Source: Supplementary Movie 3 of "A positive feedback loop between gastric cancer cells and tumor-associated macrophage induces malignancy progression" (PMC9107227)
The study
The authors use cultured human gastric cancer cells, macrophages derived from human blood monocytes, and mice to study signalling between tumour cells and macrophages, including the chemokine CXCL8 and its receptors CXCR1 and CXCR2.

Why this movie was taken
It is part of the receptor knockdown tests. Human gastric cancer cells (HGC-27 or NUGC3; the file does not say which) were plated on Matrigel in six-well plates and filmed by phase contrast, with no fluorescent marker. Three labelled panels: Ctrl (top left), CXCL8 (top right; recombinant human CXCL8, 50 ng/ml in the related inhibitor experiment) and CXCL8+si-CXCR1/2 (bottom left; CXCL8 plus siRNAs against both receptors). The bottom right is empty. One image every 10 min for 48 h, by the methods; no clock or scale bar is printed.

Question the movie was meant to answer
Does CXCL8 affect the movement of gastric cancer cells on Matrigel, and does knocking down CXCR1/2 make any difference?

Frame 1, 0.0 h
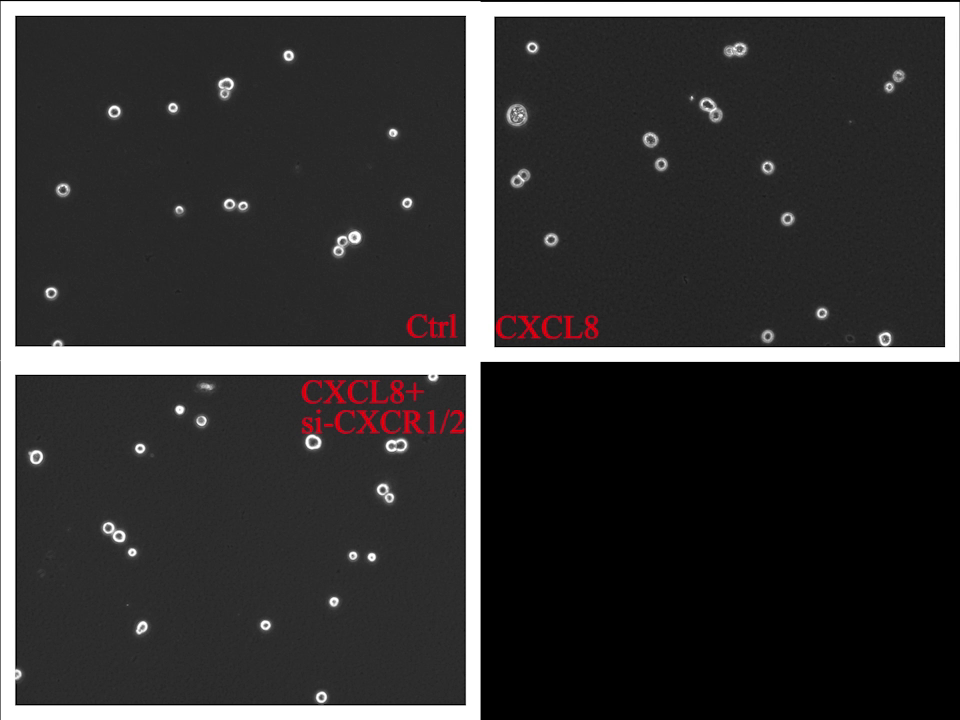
These are human gastric cancer cells at the start of a migration test, still rounded on Matrigel, a laminin- and collagen IV-rich basement membrane gel. To crawl, such cells normally engage the matrix through integrins, push out actin-driven protrusions and pull the rear forward with myosin. CXCL8 can feed into this machinery: it binds the G-protein-coupled receptors CXCR1 and CXCR2, which in other cells signal through Gi to PI3K and Rac and so promote protrusion. Because the chemokine is probably uniform in the well, the likely readout is how much cells move (chemokinesis) rather than directed travel. The siRNAs should deplete both receptors, testing whether any CXCL8 effect needs them; the movie itself cannot show how complete the knockdown is.

In all three conditions nearly every cell is a compact sphere with a bright phase halo and no clear lamellipodium, as expected of recently plated cells that have little adhesion or polarity yet. The cells are similarly sparse, mostly single or in touching pairs and triplets, which could be clumps from plating or recent divisions. One CXCL8-treated cell is much larger and granular, possibly a vacuolated or dying cell. The conditions therefore start alike in shape, and one frame cannot reveal motility.

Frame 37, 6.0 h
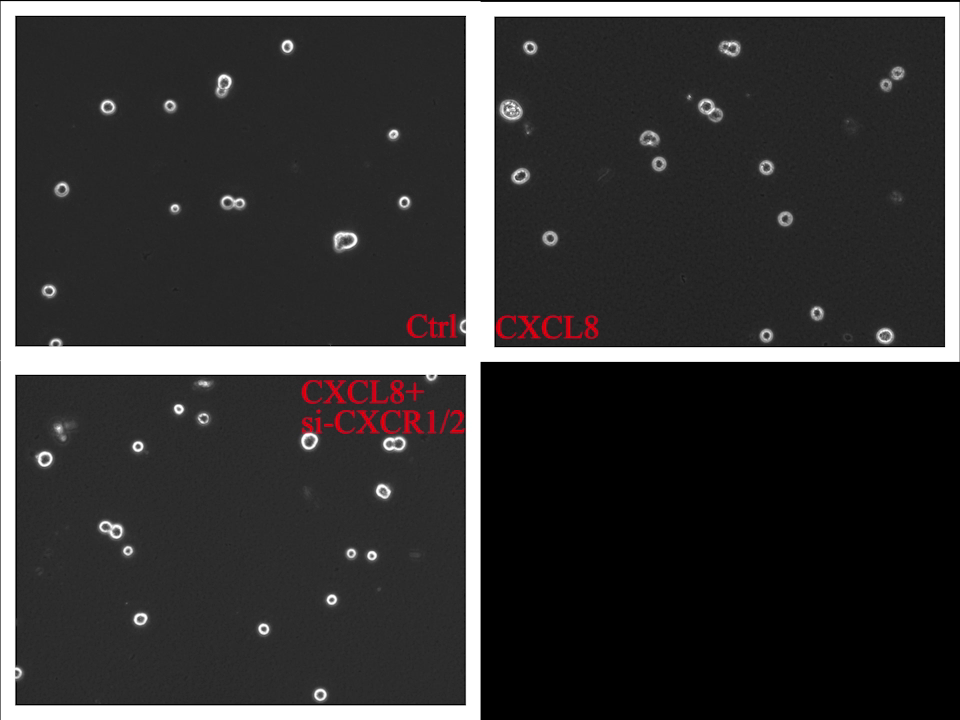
The cells are sticking to each other before they start to crawl, and this happens in all three conditions. The control triplet draws together from about 2.5 h and is one notched mass by 5 to 6 h, and a separated control pair closes its gap. One CXCL8-treated pair shares its outline by about 3.5 h and is a smooth oval by 4.5 h, and a knockdown pair merges by 5 to 6 h. Probably adhesion molecules such as cadherins widen the contacts while cortical actomyosin pulls the cells together. The joining is not always final: another treated pair is a single oval by about 1 h but shows a cleft again from 3 h, and the larger member of a touching control pair splits into two or three lobes between 0.3 and 1.3 h and re-fuses by 2 h. Division with sisters re-adhering would fit the control, and flexing at a contact would fit the treated pair. Phase contrast cannot exclude overlap, engulfment or fusion.

Most single cells stay round and bright-haloed, without visible lamellipodia, and shift little. One knockdown cell moves about half its diameter, and an elongated one rounds up. Traction on the soft Matrigel therefore still seems weak. No CXCL8 effect on movement is visible yet, and with no effect there is nothing for the knockdown to block. The granular CXCL8-treated cell persists without obvious lysis.

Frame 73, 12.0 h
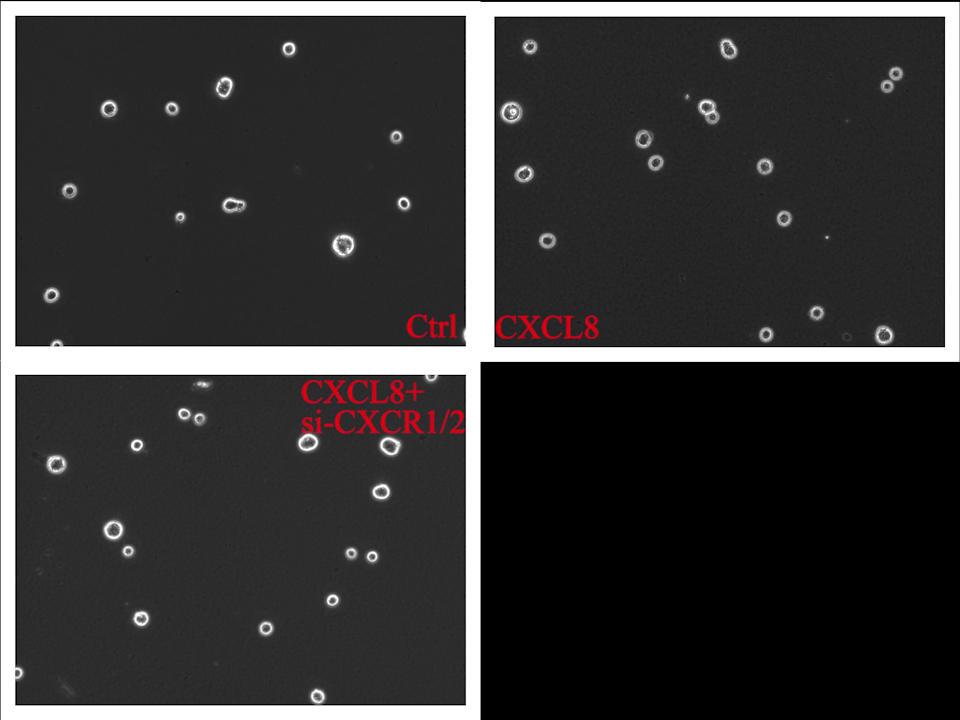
Touching cells are compacting into tighter units in all three conditions, so cell-cell cohesion still outweighs pulling on the matrix. The control triplet loses its notch and rounds up at about 7 h. In the knockdown, one pair loses its cleft by about 8 h and then rounds up, and a second merges between 10 and 12 h. One CXCL8-treated oval rounds up by about 8 h. Another treated pair keeps flexing: two-lobed at 7.5 h, a single oval from about 8.2 h, cleft again at 10.2 h and oval by 11 h, so its contact is still yielding. In the control, one pair is a smooth oval by 12 h, while another only starts to lose its cleft. Widening contacts under cortical tension would give this droplet-like rounding, but engulfment or fusion would too.

Most single cells stay round. One treated cell is an exception: from about 11.5 h a faint, flat flap shows along one side of its bright body, perhaps a first small lamella. The few clear displacements, roughly a cell diameter or less, are a small control cell, a knockdown cell, and two knockdown cells that draw closer. CXCL8-treated cells are no more mobile, so no receptor-dependent stimulation of travel is visible yet. The large granular CXCL8-treated cell shrinks around a bright centre, possibly degenerating.

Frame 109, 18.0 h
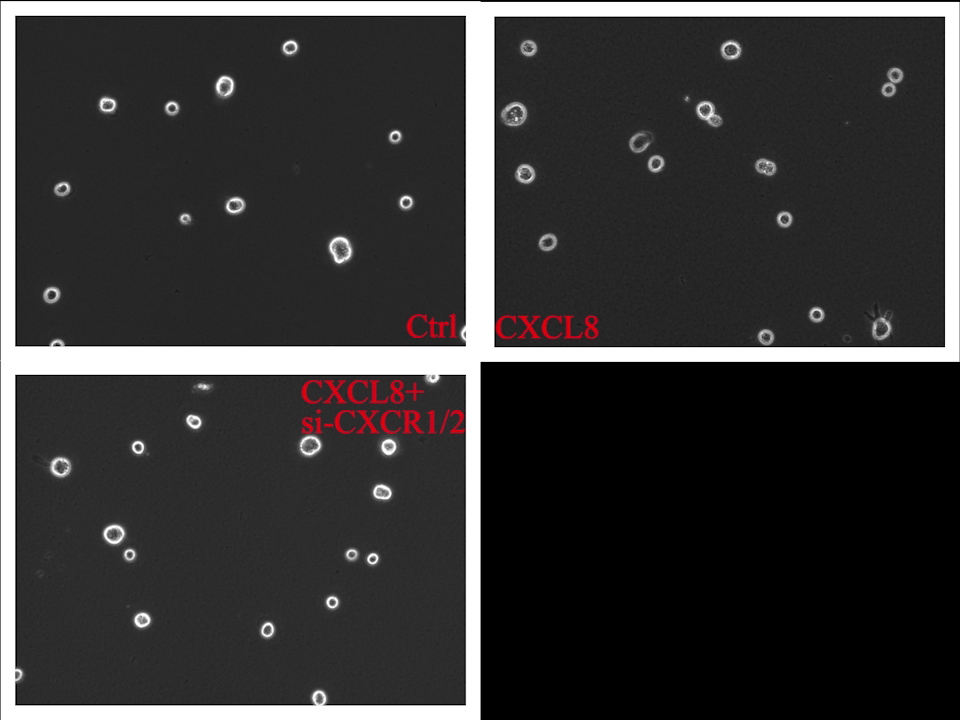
The first CXCL8-treated cells are engaging the matrix. One widens its faint side flap from about 14 h and by 16 h is a curved, elongated cell with a weak, uneven halo, as if flattening and polarising. Another becomes oval and irregular at 13 to 14 h and from about 16.7 h sends thin spikes from one side, several of them by 17.5 h. They are probably actin-rich protrusions probing the Matrigel, though gel wrinkled by its pull could look similar. This would fit receptor-driven protrusion, but it is only two cells and neither travels far. A knockdown cell that has shifted about a diameter since the start has a faint dark streak on the side it left, probably disturbed gel or material left behind rather than a leading protrusion.

Cohesion continues in all conditions. Two knockdown cells meet at 13 h and form one oval by 15 h, so they can still approach and adhere. A control pair compacts by 15 h. A control cell turns two-lobed at 16 h and compacts again, and a treated cell becomes a doublet at 17.5 h; both are probably divisions, so some earlier mergers may have been sisters re-adhering. The control mass buds a small bright sphere at 17 h and partly draws it back. The granular treated cell enlarges again, arguing against simple degeneration.

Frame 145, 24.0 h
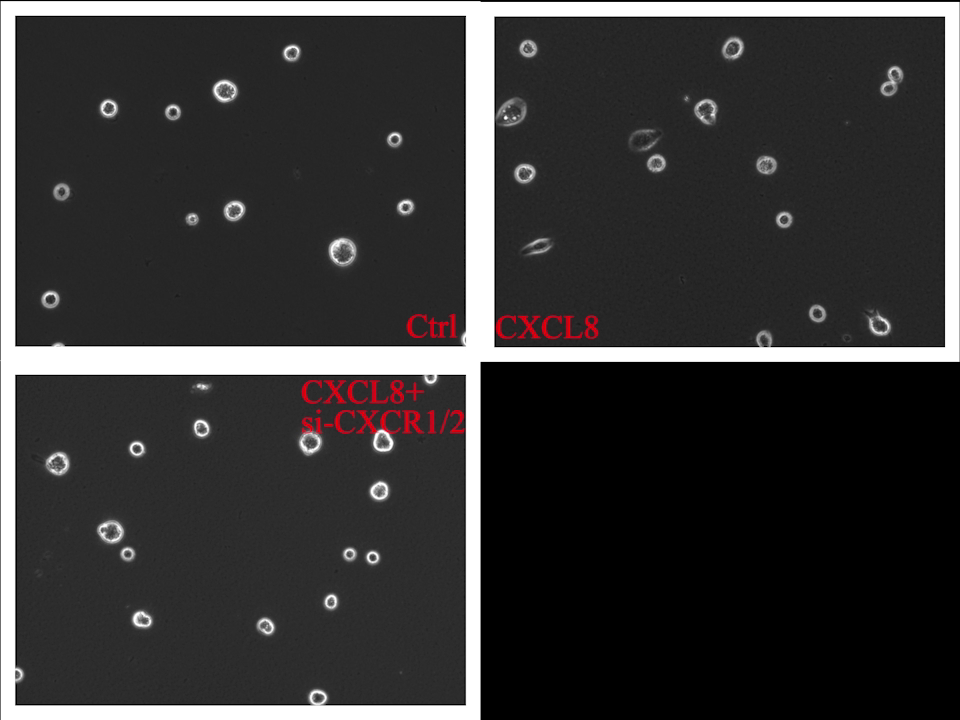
Polarisation and spreading are now becoming a feature of the CXCL8-treated cells. One smooth round cell turns oval at about 21 h, tapers by 21.7 h and is a thin spindle by 24 h. The curved cell first becomes a broad, dim oval and by 24 h is a pointed leaf, its weak halo suggesting a flatter body. The granular cell draws out to a point from about 20 h, so it is probably alive. The spiked cell's protrusions come and go, ending as two short prongs, as expected if adhesions form and fail. Rac-driven actin protrusion and integrin traction downstream of CXCR1/2 could explain this, but none of these cells travels far, and most treated cells stay round.

Control and knockdown cells form no such spindles, which fits receptor dependence. They are not inert: one knockdown cell stretches into a blunt two-lobed shape at 23 h, then rounds up after shifting about half a diameter, and a neighbouring unit buds at 22.3 to 23 h. A control unit buds at 20.3 to 21 h, and a small control cell turns two-lobed at about 19.5 h. Outlines are typically at least one and a half times their starting area in every condition, partly through mergers. Growth with division, the sisters re-adhering, would explain many of these episodes; blebbing would too. A treated touching pair compacts from 22 to 24 h, so cohesion persists everywhere.

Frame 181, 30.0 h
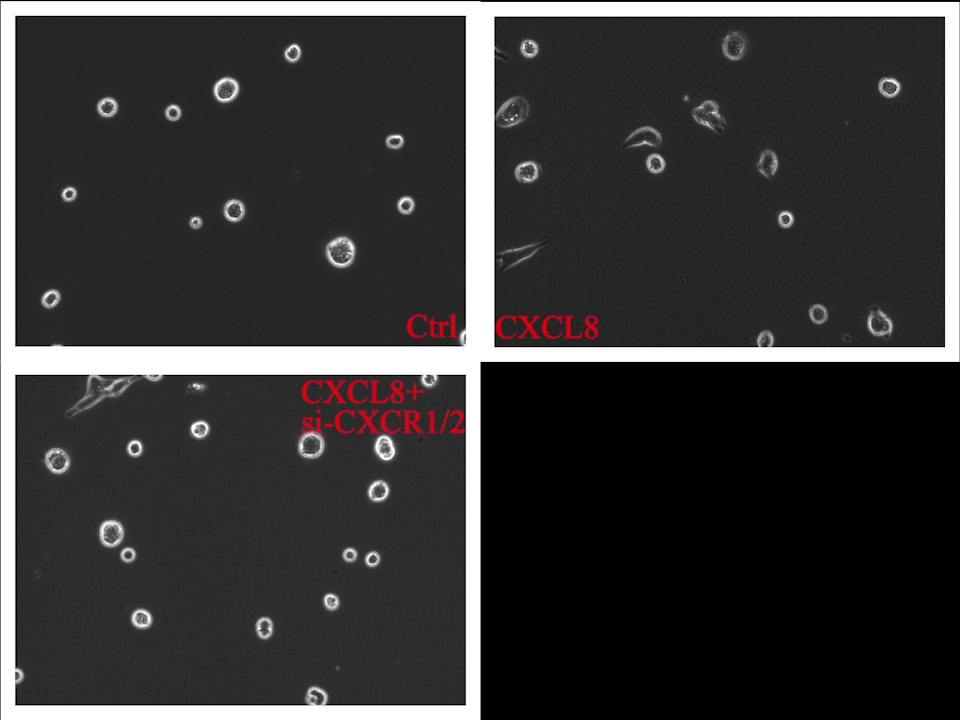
CXCL8-treated cells are increasingly shifting from rounded to spread and polarised, though they still travel little. The thin spindle lengthens by about half, and its front leaves the field by about 29 h while its rear advances only about a quarter of a body length, so this is mostly elongation. A second treated cell pushes a tapered process into the field from about 27.7 h. The curved cell stretches by 26 h, then bends into a crescent, and a nearby compacted pair becomes irregular with several lobes by 30 h. Another round cell tapers from about 28.7 h. Their faint halos suggest flatter bodies, as expected if actin protrusions are being held by integrin adhesions. The spiked cell has withdrawn its prongs by 25 h, so grip can still fail. A touching treated pair gains a third lobe at 26.7 h, probably a division, and compacts to one body by 30 h.

Control cells do not spread. One turns two-lobed at 24.7 h and another at 28 h, and both close up again, as dividing cells with adherent sisters would.

The knockdown result now needs qualifying: from about 27.8 h an elongated, branched group enters from outside the field, its pointed tip advancing about two cell diameters by 30 h. Incomplete knockdown or CXCR1/2-independent motility could explain this, so polarisation is not unique to the group with untreated receptors. Other knockdown cells only form transient lobes and re-round.

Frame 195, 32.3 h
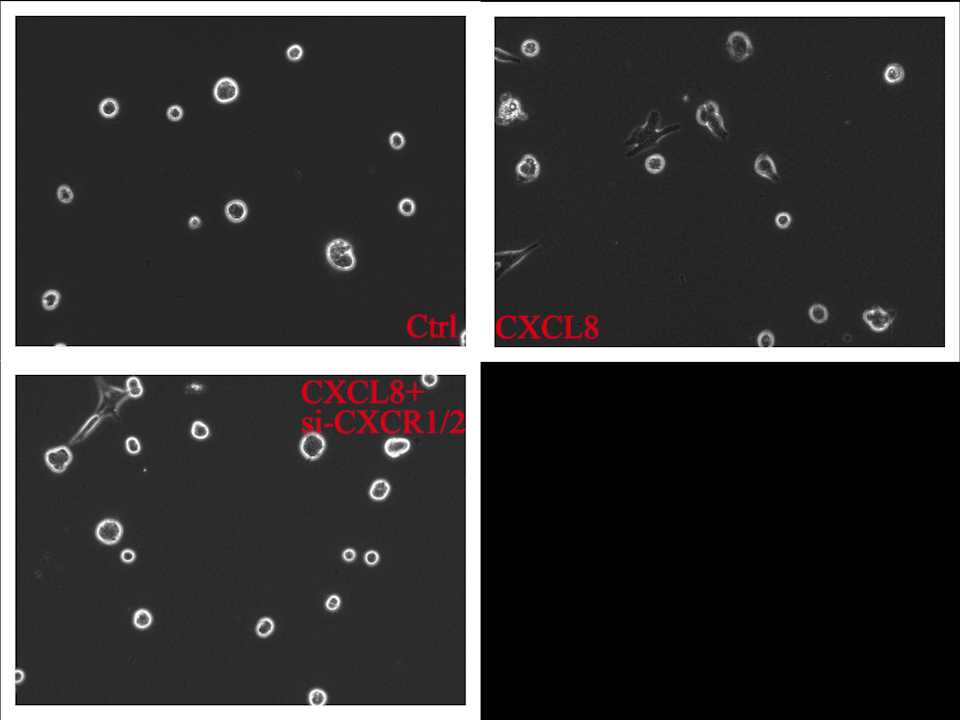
CXCL8-treated cells are remodelling quickly rather than steadily crawling. The crescent cell draws in, showing a small bright sphere beside a larger body at 31.0 to 31.3 h, then flattens within an hour into dim, branching arms. Mitotic rounding followed by daughters respreading would fit, but so would one cell releasing and rebuilding its adhesions. The tapered cell similarly rounds near 31.2 h and regrows a point, while the edge spindle shortens and re-extends, so protrusions are renewed after failing. The large granular cell abruptly becomes bright and lumpy between 32.2 and 32.3 h, suggesting contraction with blebbing, possibly early death. A compacted treated pair turns two-lobed at 31.5 h and three-lobed by 31.7 h, then closes up again by 32.3 h; the extra lobe favours a division. The tapered process that entered earlier keeps advancing toward a round cell.

In the knockdown, the branched group's tip extends nearly two more cell diameters and makes contact with a round cluster at about 31.5 h, which then becomes three-lobed. A round unit attached at the group's rear is carried into view. A second, large round knockdown unit puts out a first fine spike at about 32 h. This strengthens the earlier caveat: matrix grip persists in some cells. A knockdown doublet separates into two lobes, then partly re-compacts. Control cells remain round; only their large mass bulges and clefts, without spreading.

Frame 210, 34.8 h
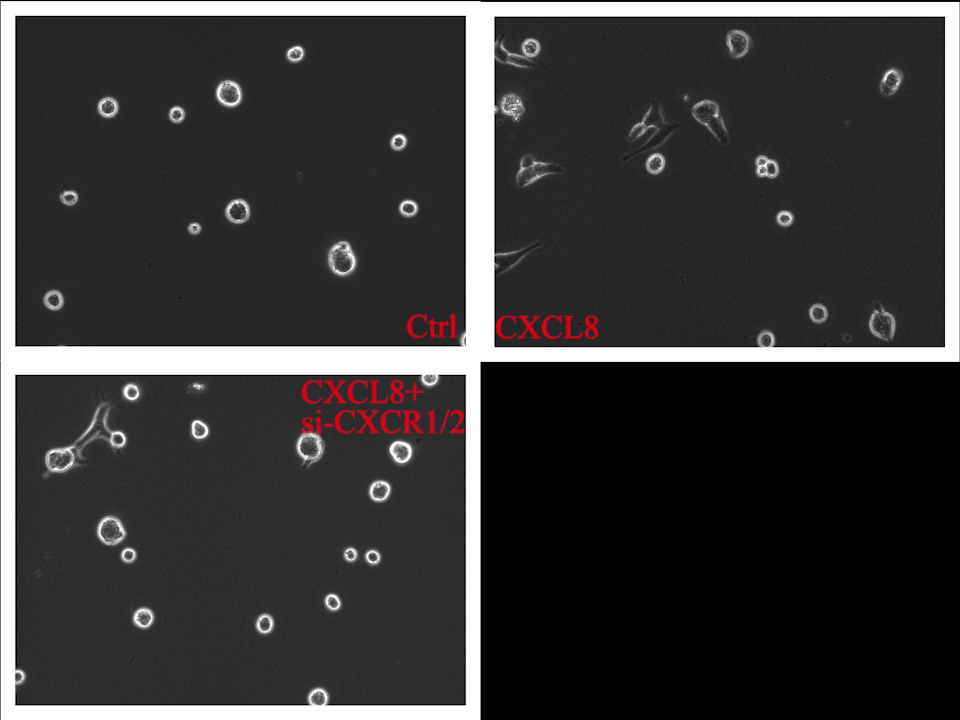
CXCL8-treated cells keep breaking and rebuilding their grip, and more units spread. A round treated unit near the edge tapers from about 33.7 h, then flattens into a lobed, pointed shape. In the branching group, one part rounds up at 33.3 h, becomes two small bright bodies by 34.2 h and elongates again from 34.5 h, beside a dim spindle that stays flat. That sequence favours division followed by rapid readhesion. The tapered cell rounds up and shows two lobes at 34.5 h and three by 34.8 h, through division or blebbing. The treated cell that entered earlier advances alongside a round cell and reaches it by about 34 h, one of the few clear translocations. Of the two lumpy treated cells, one flattens and regains a point, arguing against death, while the other stays granular but intact.

In the knockdown, the branched group draws fully into view by about 33 h and releases the round unit at its rear, leaving only a thin strand. An arm contacts a small round cell by 33.2 h, and that cell shifts about a diameter toward it, probably pulled through an adhesive contact. The large spiked knockdown unit keeps its spikes, which lengthen, so matrix probing is not limited to the group that entered. The control mass smooths its cleft. One control cell splits into two at 33.3 h and closes up by 34 h, probably a division, and control cells still do not spread.

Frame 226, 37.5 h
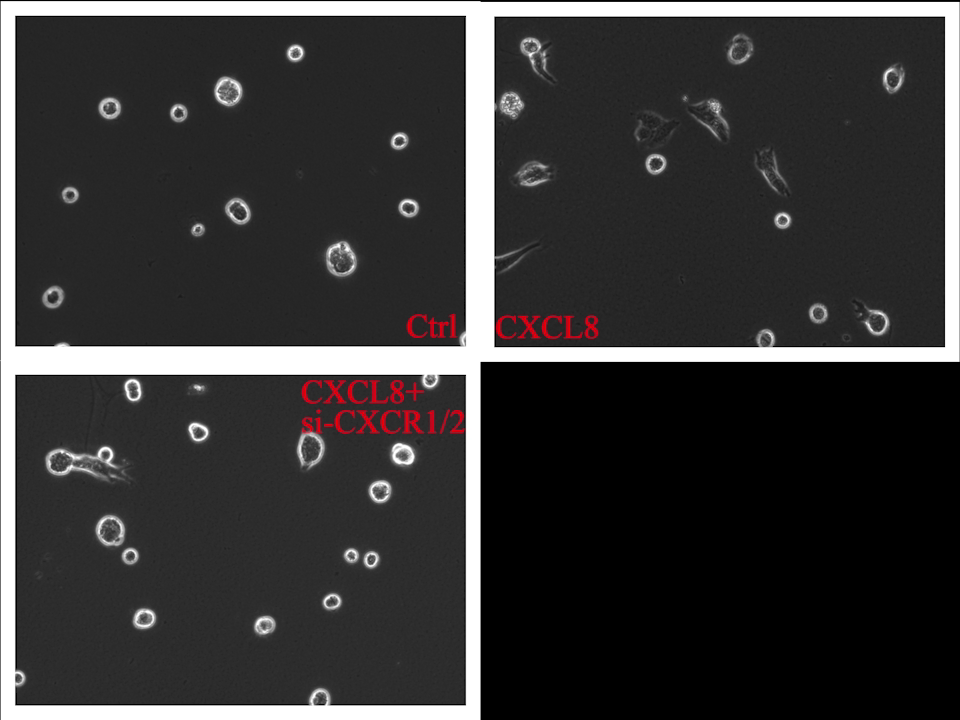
CXCL8-treated cells keep cycling between contraction and renewed matrix grip. The three-lobed cell has four lobes at 35.2 h, elongates as one unit by 35.5 h and is a long spindle with ragged ends by 37.5 h. One, two, three and then four lobes in under an hour suggest the members of a small unit dividing in turn and re-spreading together, though blebbing remains possible. The branching group flattens by about 36.2 h into a dim, broad sheet, as expected if new adhesions stabilise actin-driven spreading. The lobed cell near the edge rounds up by 36.2 h and respreads; another contracts into a round body, keeping a frayed protrusion. The treated cell that crawled in is now wholly inside the field by 36.2 h, two-bodied and pressed against the round cell it reached, with frayed processes by 37.5 h.

In the knockdown, the branched group reverses polarity: its long arm retracts by 36.2 h, leaving faint strands, probably retraction fibres or strained gel, while a new frayed front extends past the attached small cell, dragging it along. The spiked cell becomes a teardrop. These cells clearly retain protrusive and contractile machinery, whether through residual receptor or another pathway. Two others repeatedly become two-lobed and re-round, which argues against each episode being a division. Control cells remain unspread, only slightly changing roundness.

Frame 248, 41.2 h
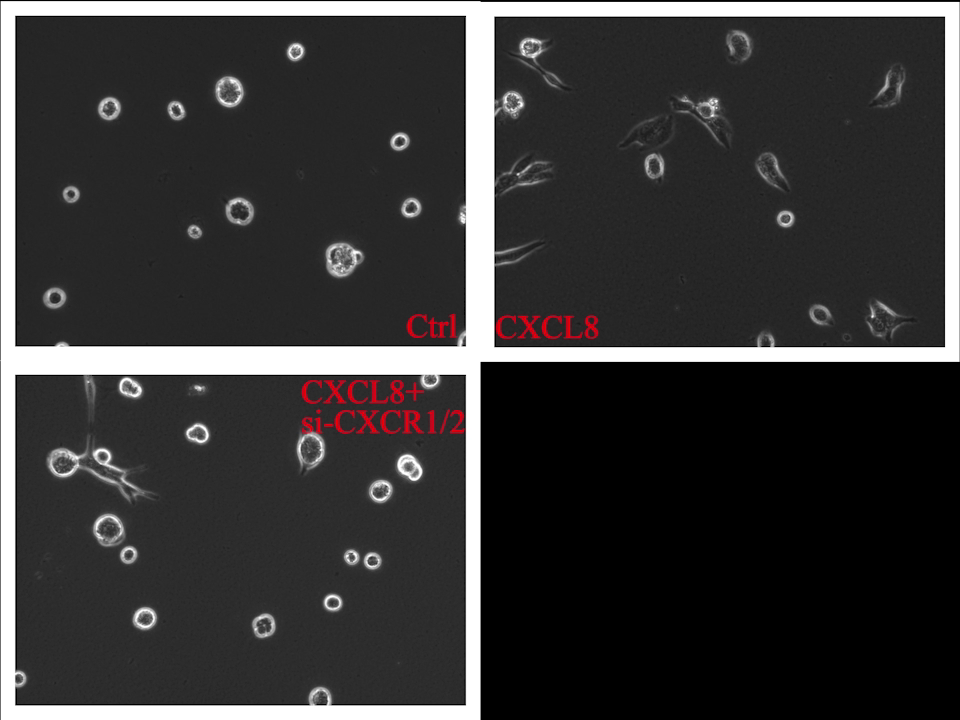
CXCL8-treated cells are extending their matrix grip to more of the population. An oval cell becomes a long, bent spindle between about 40 and 41.2 h, and two round cells taper. The frayed cell stays compact until about 40 h, then flattens into a multi-pointed star, probably as actin protrusions gain integrin anchorage on several sides. The ragged spindle draws in its rear to a teardrop, suggesting myosin-driven detachment, yet barely translocates. The cells that crawled in beside a round cell pull up into two small spheres by 38.7 h and three by 39 h, then re-extend as thin spindles by 40 h, through division followed by regrip or transient contraction. The broad sheet narrows to a pointed leaf.

In the knockdown, a process descends from outside the field along the faint strands and appears to reach the branched group by 41.2 h. Those strands may therefore have been its path, or part of another cell, rather than only retraction fibres. The group's front blebs or rounds locally, then forms slender prongs. Most other knockdown cells only change lobes; one goes from two lobes to three at 38 h and four by 39.2 h, as if both members of a pair divided. The control mass buds a small sphere that is still there at 41.2 h. Control cells remain unspread, but a central one puts out a short, thin spike from about 40.8 h, the first probing seen without added CXCL8.

